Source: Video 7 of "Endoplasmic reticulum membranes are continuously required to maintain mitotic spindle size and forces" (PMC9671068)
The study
The authors microinject living Drosophila syncytial embryos, in which many nuclei divide in a shared cytoplasm, to disturb the endoplasmic reticulum (ER) acutely during metaphase, and test whether this affects the mitotic spindle. The tool is cytATL, the cytosolic domain of atlastin, a dominant-negative protein that inhibits ER membrane fusion.

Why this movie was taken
It is a photobleaching (FRAP) experiment on spindle microtubules. Embryos express β-tubulin–GFP (shown in grey), which labels spindle microtubules; the ER is not shown. All embryos were first injected with UbcH10 C114S to arrest them in metaphase, then injected with buffer (left panel, control) or cytATL at 60 mg/ml (right panel). One half of a spindle is bleached; by the methods, the first frame is pre-bleach and bleaching is set to the second time point. Which spindles were bleached is not marked in the frames supplied. Two images per second; the clock (min:s, relative to pre-bleaching) runs from 00:00 to 03:38. Scale bar 10 µm.

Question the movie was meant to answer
How does β-tubulin–GFP fluorescence in the bleached half-spindle behave over time, and does this differ between buffer- and cytATL-injected embryos?

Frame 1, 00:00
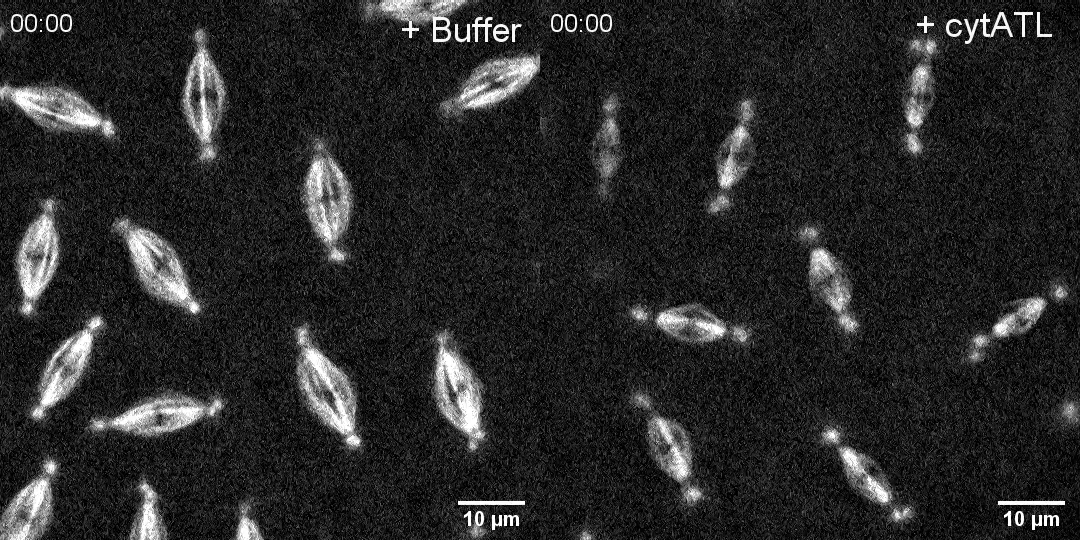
These are mitotic spindles sharing one cytoplasm, each built from β-tubulin–GFP-labelled microtubules that run from two poles toward chromosomes at the equator. UbcH10 C114S is a dominant-negative E2 that blocks APC/C-driven destruction of cyclin B and securin, so spindles should hold at metaphase. That is a steady state rather than a static one: microtubules grow, shrink and flux poleward while exchanging subunits with the soluble tubulin pool. In other work on fly embryos, this turnover takes only seconds. Bleaching one half-spindle will test it, because fluorescence should return only as unbleached tubulin enters. In fly embryos, ER-derived membranes also wrap the spindle, so blocking ER fusion could plausibly alter spindle structure or its tubulin supply.

Before bleaching, every spindle is bipolar with no sign of anaphase. Buffer spindles are full and tapered, with bright bundles, probably including kinetochore fibres, flanking a dim equator where unlabelled chromosomes probably sit; their centrosomes lie close against the poles. The cytATL spindles already differ: their bodies are shorter, narrower and dimmer, centrosomes stand off across faint gaps, and some poles carry two tubulin foci, perhaps separated centrioles. Brightness between separate embryos is a weak comparison, so recovery should be judged against each spindle's own starting level.

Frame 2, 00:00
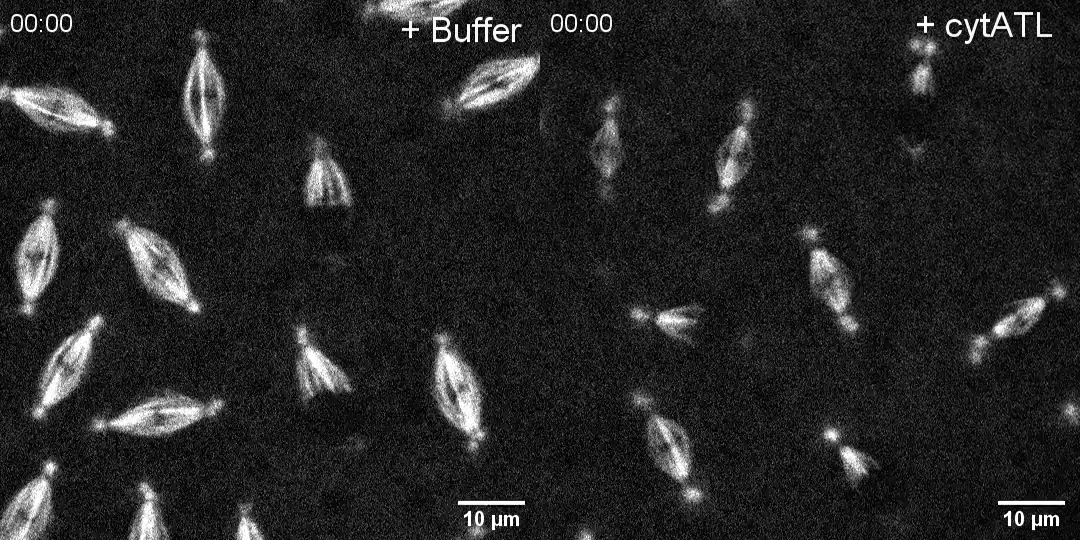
The laser has just destroyed GFP fluorescence in one half of five spindles, two in the buffer embryo and three in the cytATL embryo, leaving single half-spindles that end abruptly near the equator. The dark halves have probably not depolymerized: bleaching kills the fluorophore, and their tubulin most likely remains in polymer, now invisible. The surviving halves and unbleached neighbours keep their form, which argues against spindle collapse and gives internal references for imaging-related fading.

The remaining bundles fan out from each pole and still end near the equator with no obvious spread of label into the dark half. That is expected within about half a second, too short for much subunit exchange or flux. Faint tubulin signal persists where the bleached centrosomes lie in both embryos, either incompletely bleached or already incorporating fresh subunits from the cytoplasm. Both conditions therefore start from a similarly deep loss, and no difference in turnover can be judged yet.

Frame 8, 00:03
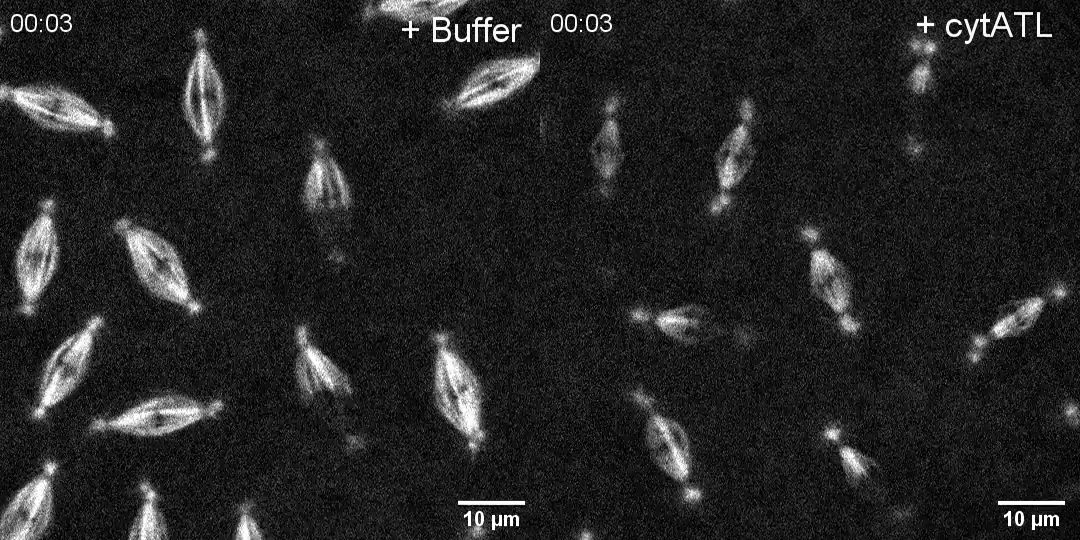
Fresh tubulin–GFP is already entering the bleached halves in both embryos, and the centrosomes recover first. Each bleached pole has brightened into a distinct spot while most of the half-spindle between it and the equator is still dark. That gap argues against label sliding across from the surviving half. Poleward flux in fly embryos, at roughly 0.05 µm/s in other work, would move only a fraction of a micron in 3 s. More likely, unbleached dimers diffuse in from the cytoplasm and polymerize into short, rapidly turning-over microtubules nucleated at the centrosome. This supports the earlier suggestion of early incorporation there, though some residual unbleached signal may contribute.

Near the equator, the sharp bleach edge softens and faint fibres extend past it, consistent with new growth within the spindle, including plus ends from the surviving half. Recovery has begun with cytATL as well as buffer, so cytATL does not block tubulin exchange; any difference in rate remains unclear.

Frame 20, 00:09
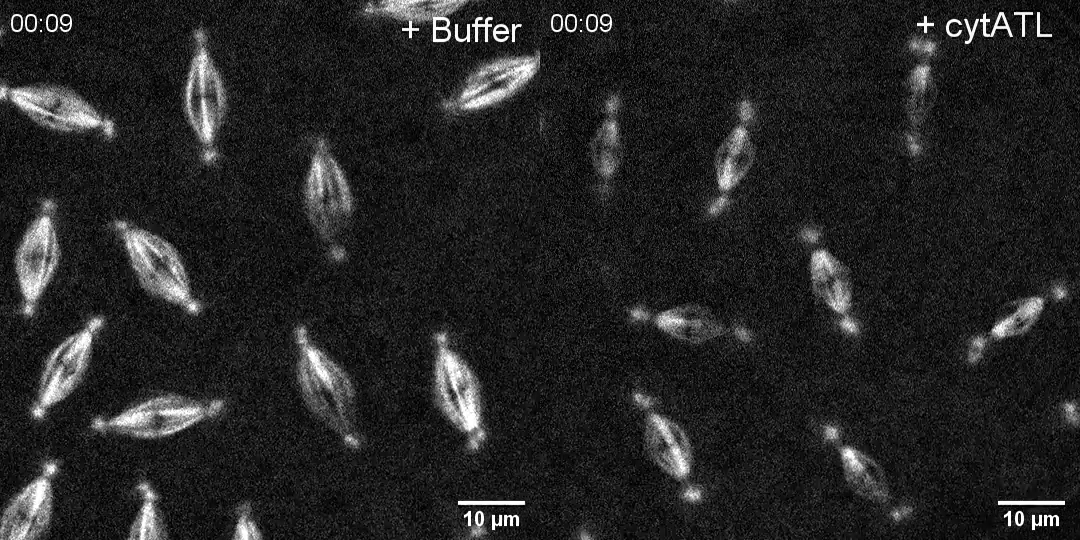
The spindles are replacing microtubule subunits throughout the bleached halves: by about six seconds faint fibres span most of the dark region, and the spindles are becoming bipolar in outline again. The replacement is far from complete. Judged against unbleached neighbours, the bleached halves hold only about 36–40% of their starting tubulin signal, with the same value in buffer and cytATL.

Refilling is also graded. The centrosomes and the stretch next to the equator lead, at roughly half their starting signal, while the pole-side part of the body between them holds only about a fifth to a quarter. Many plus ends probably lie toward the equator, so growth there would add fresh tubulin first; in fly S2 spindles, too, the equator recovers faster than the pole (PMC3080273). Flux could carry label only about 0.3 µm in these six seconds, so local growth and shrinkage must do most of the work. In buffer the refilled halves still lack bright bundles, as expected if kinetochore fibres lag.

All five surviving halves have lost about 10–17% relative to neighbours, probably by taking up bleached dimers, with some stray bleaching at the start.

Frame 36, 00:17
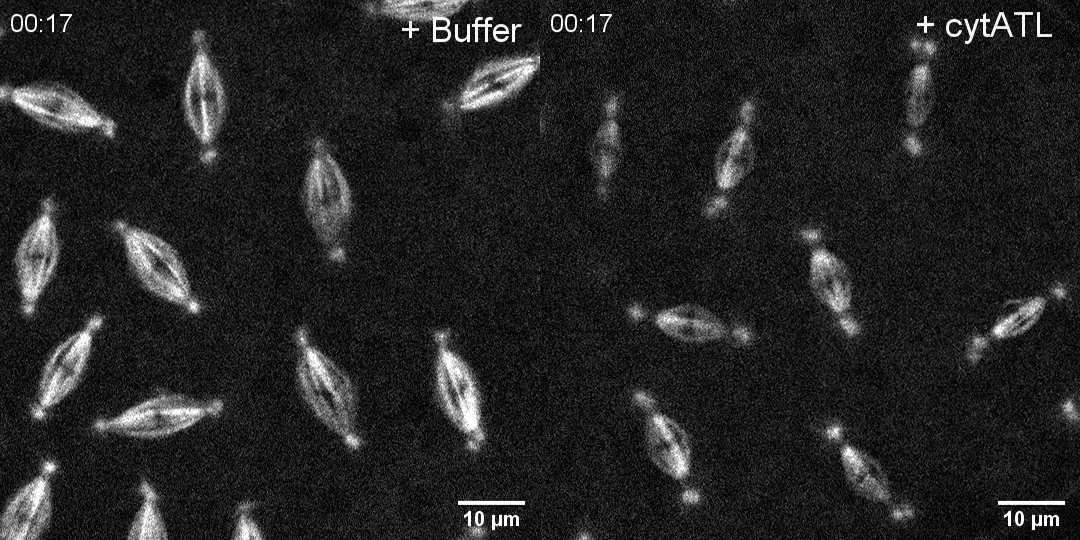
The spindles are still refilling their bleached halves at a substantial pace, and they pass the halfway point in this interval. Against unbleached neighbours, the bleached halves rise from about 36–40% to about 57–65% of their starting tubulin signal, and each of the five reaches half at about 12–15 s. The pace has eased only moderately since the first ten seconds.

The gradient along the half-spindle persists: centrosomes and the equatorial side are well refilled, while the pole-side body trails. In buffer, the surviving halves still hold the brighter bundles and the recovering halves look finer, which fits kinetochore fibres exchanging more slowly, though these fibres are not identified directly. Flux at published rates would have carried polymer less than 1 µm by now, so local exchange still explains most of the recovery; flux could add to the pole-side lag by moving bleached polymer toward the pole.

The cytATL spindles recover in step, and their detached bleached-side centrosomes are approaching their partners. Tubulin therefore still reaches and assembles at these separated poles. All spindles keep their bipolar form, so the metaphase arrest holds.

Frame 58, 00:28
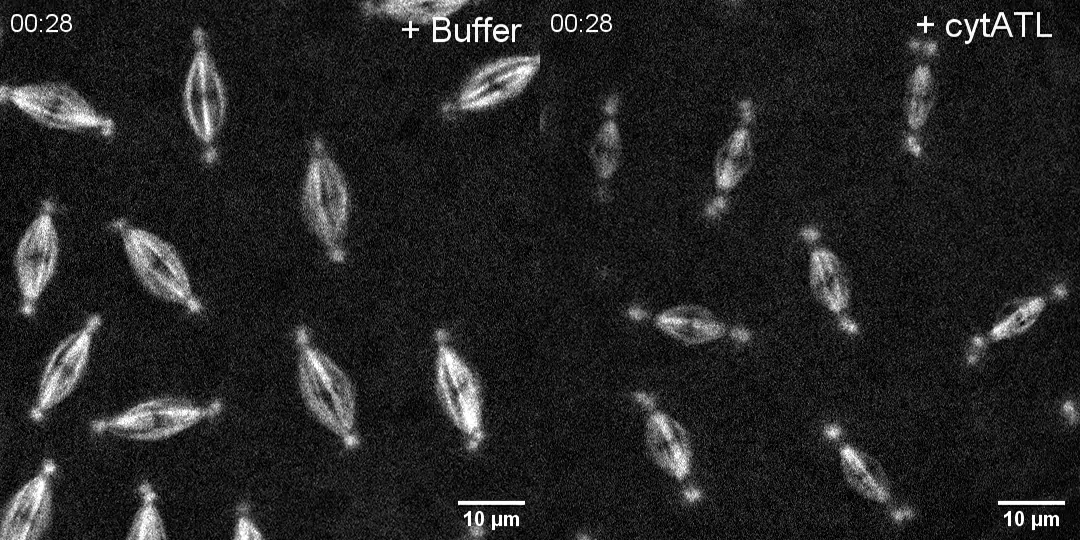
The spindles are bringing the bleached halves close to balance with their partners: over these 11 s the halves climb from about 57–65% to about 73–82% of their starting tubulin signal, relative to unbleached neighbours. The centrosomes and the equatorial side are nearly refilled, and the last clear deficit lies in the body just short of the bleached pole. Flux at published rates would have carried polymer about 1.4 µm since bleaching, too little to refill a half-spindle but enough to contribute to that pole-side lag. Local exchange must still dominate.

In buffer, the recovering halves now show clearer bundles converging on their poles, where they earlier looked finer and more uniform. This tentatively supports slower-exchanging fibres, probably kinetochore fibres, catching up after the more dynamic microtubules.

The cytATL spindles recover to the same level with detached centrosomes still labelled, so their abnormal architecture coexists with ongoing turnover. The bleached spindles as wholes still hold less label than their neighbours, so much of the incoming tubulin must come from outside each spindle. One peripheral cytATL spindle is faint at its far pole, possibly from leaving focus. No spindle enters anaphase.

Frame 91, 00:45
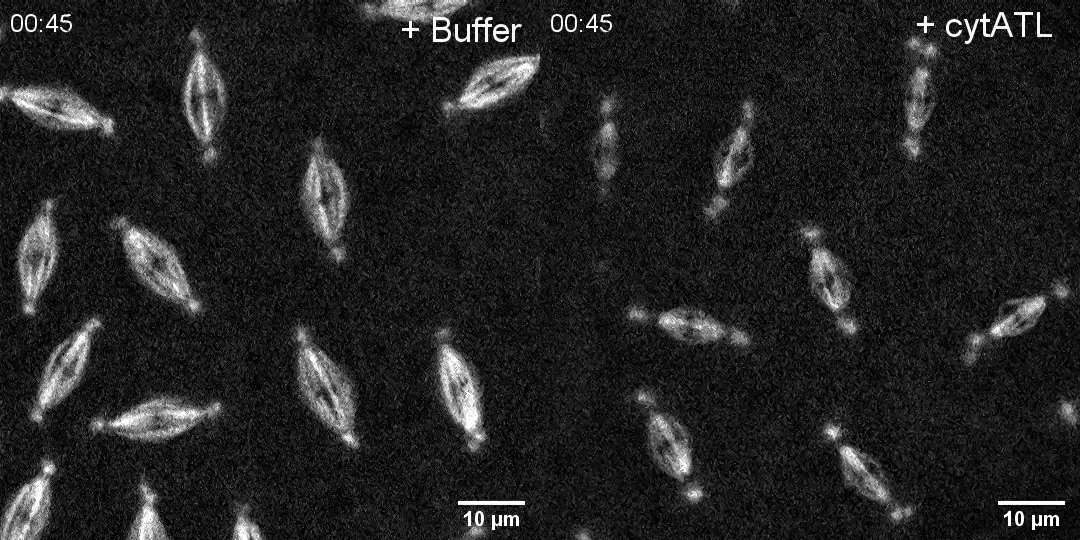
The spindles are finishing their refilling and entering a dynamic plateau, in which incoming tubulin carries nearly the same label as the tubulin leaving. Over these 17 s the bleached halves gain slowly, from about 73–82% to about 82–96% of their starting signal relative to neighbours, with no consistent difference between buffer and cytATL. The dim stretch just short of each bleached pole fills in last. A large pool of stable, still-bleached polymer is therefore unlikely, although a small slow fraction, such as some kinetochore fibres, could be hidden.

The surviving halves, which had dimmed after the bleach, regain part of that loss relative to neighbours. Bleached dimers are therefore being diluted into the wider cytoplasm, and the two halves are not simply sharing a closed supply.

The cytATL spindles do all this while keeping their narrow bodies and detached, labelled centrosomes, so their altered shape does not reflect a halt in tubulin exchange. The peripheral cytATL spindle stays faint at one pole, probably through focus. Spindle lengths hold without anaphase, so any ongoing flux must be balanced by assembly and disassembly.

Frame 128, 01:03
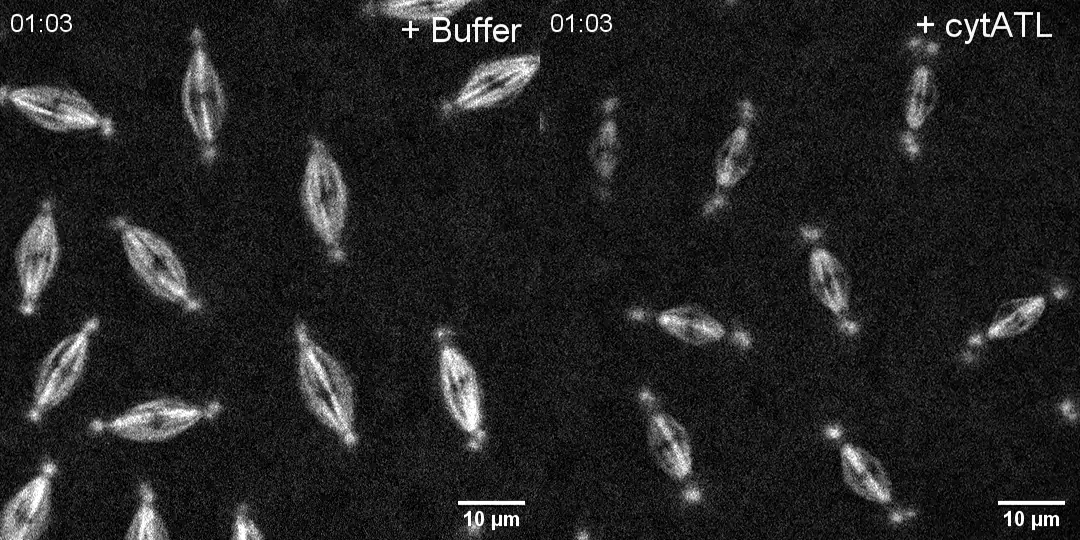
The bleached spindles have now drawn level with their unbleached neighbours: relative to them, whole-spindle tubulin signal has returned to about 90–104% of its starting value in both embryos. The missing label has been replaced from the shared cytoplasm, and the spindles sit at a dynamic plateau. Flux at published rates would by now have moved bleached polymer about 3 µm poleward. The dim pole-side stretch seen during recovery faded in place while its signal rose, so most bleached polymer was probably replaced by local exchange, with flux contributing at most part of the lag.

Individual bundles sharpen and blur in unbleached spindles as well, so this probably reflects small shifts through the focal plane.

The cytATL bodies keep their narrow form, but some of their centrosomes are changing. At the spindle nearest the top of the cytATL embryo, the paired tubulin foci have moved from about 2.1 to 2.7 µm apart since the start, and another pair from about 1.6 to 2.2 µm. If these are separating centrioles, they are slowly coming apart while the metaphase block holds.

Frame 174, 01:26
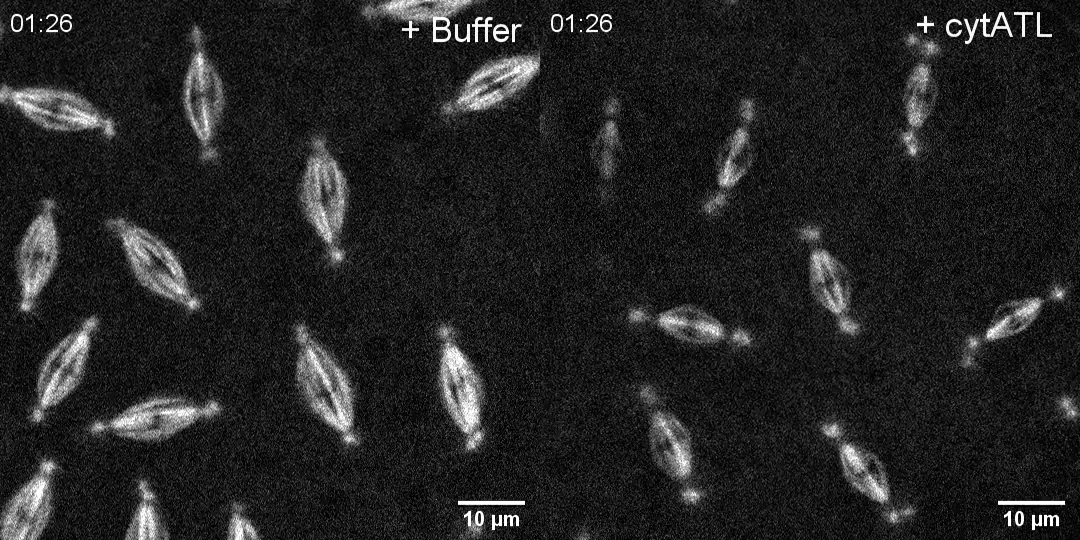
The spindle bodies remain in the same dynamic steady state in both embryos, with formerly bleached and surviving halves differing only by fluctuations that unbleached spindles show too. All spindles are gradually dimming, unbleached ones included, by about a fifth since the start, so this is more likely imaging bleaching or focus than microtubule loss.

Flux at published rates would by now have moved polymer about 4 µm, nearly the length of a half-body in the short cytATL spindles. Their present evenness therefore no longer separates flux from local exchange; the evidence for exchange rests on the refilling in the first half minute or so.

The cytATL bodies neither shrink further nor rejoin their centrosomes. The wider paired foci at their poles keep their gains, at about 2.3–2.9 µm apart, while a similar pair at one buffer pole stays near 1.6–1.8 µm. Slow separation of centrosome halves is thus beginning to distinguish some cytATL poles. With no anaphase in either embryo, the APC/C block still holds.

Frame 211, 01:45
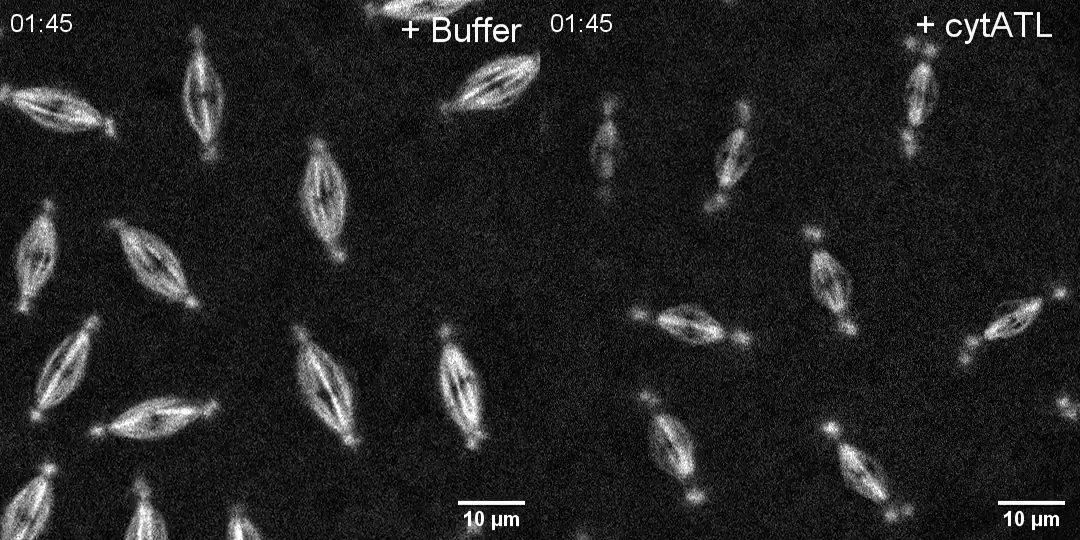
The spindle bodies stay at steady state in both embryos, with no lasting change over these 19 s. Formerly bleached and surviving halves remain similarly labelled, and changes in bundle contrast come and go in unbleached spindles too. With no late rise in the recovered halves, there is still no sign of a large, slowly exchanging tubulin fraction under either condition.

The cytATL centrosomes are less steady. Paired tubulin foci at several poles continue to part: the pair nearest the top of the embryo is now about 3.2 µm apart, from about 2.1 µm at the start, and two others have reached about 2.6–2.8 µm. The paired focus at one buffer pole has not widened. If these foci are separated centrioles, each probably still nucleates microtubules, though centrioles are not marked here. In normal fly embryos, centrioles disengage toward the end of mitosis (PMC8767211), so a long arrest might let some separate early. The faint far pole of the peripheral cytATL spindle flickers in and out of view, which fits a pole near the edge of focus. No spindle enters anaphase.

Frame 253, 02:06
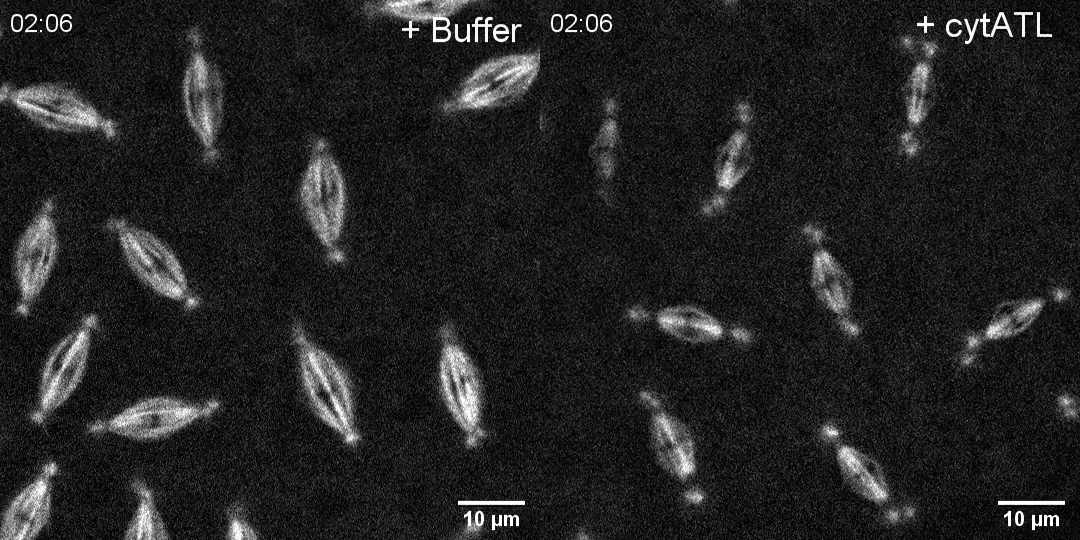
The spindle bodies remain at steady state in both embryos, with no lasting shift in tubulin that sets formerly bleached halves apart. Half-recovery took about 12–15 s, so by two minutes the dynamic microtubules have probably been replaced many times over. Spindle shape must therefore be rebuilt continually by nucleation, motors and crosslinkers, and the narrow cytATL form is renewed just as faithfully as the fuller buffer form. This suggests that cytATL changes how the spindle is organized or how much polymer it holds more than how fast its subunits exchange.

The top pair of foci in the cytATL embryo is now about 3.5 µm apart, and the opposite pole of the same spindle resolves into two foci about 1.9 µm apart. Moment-to-moment merging of close pairs probably reflects tilt or noise, but the overall trend is slow separation. The outer focus tends to move away while the inner one stays near the body, as though only one of the pair keeps its link to the spindle. The small dark gaps at the equators, probably chromosomes, stay central, and no spindle enters anaphase.

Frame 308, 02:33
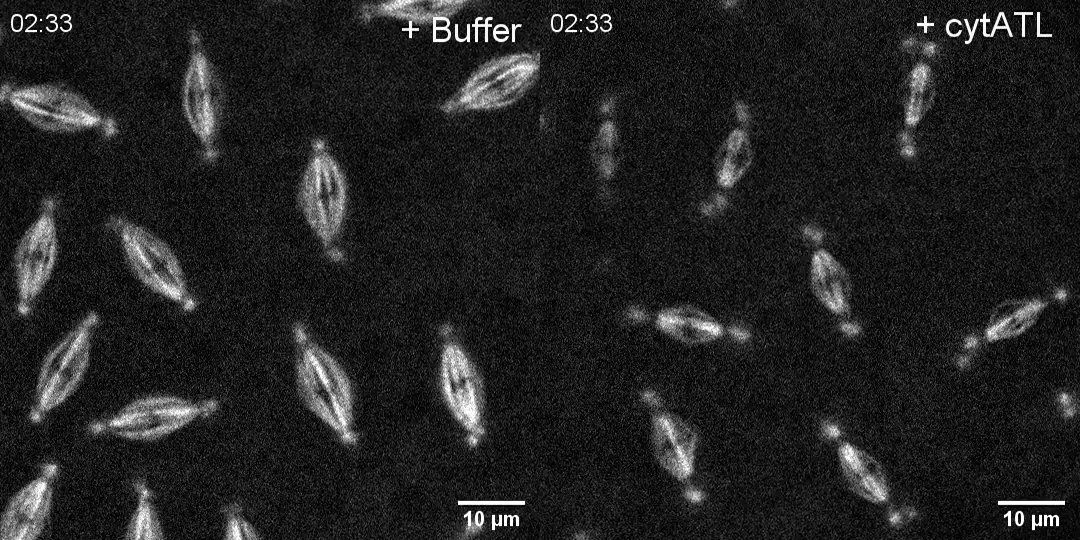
The spindles keep the same arrested form in both embryos, with no sustained change in length or shape over these 27 s. In one bleached buffer spindle the recovered half dims again by about a fifth relative to its partner, but unbleached spindles show half-to-half drifts of similar size, so tilt through the focal plane is likelier than renewed loss of tubulin. In cycle 12 fly embryos the steady state before spindle elongation lasts only 1–2 min (PMC3080273), so spindles still undivided after two and a half minutes, on top of the unfilmed time before, are stronger evidence that the APC/C block is effective.

The inner cytATL centrosomes stay close to the spindle axis across a faint gap, so sparse microtubules or motors such as dynein may still tether them. The outer member of a pair is freer: at the top spindle it now lies about 3.4 µm from its partner, off to one side of the axis. Astral pulling or simple loss of the link between the two could let it drift. This is inference, since only tubulin is labelled.

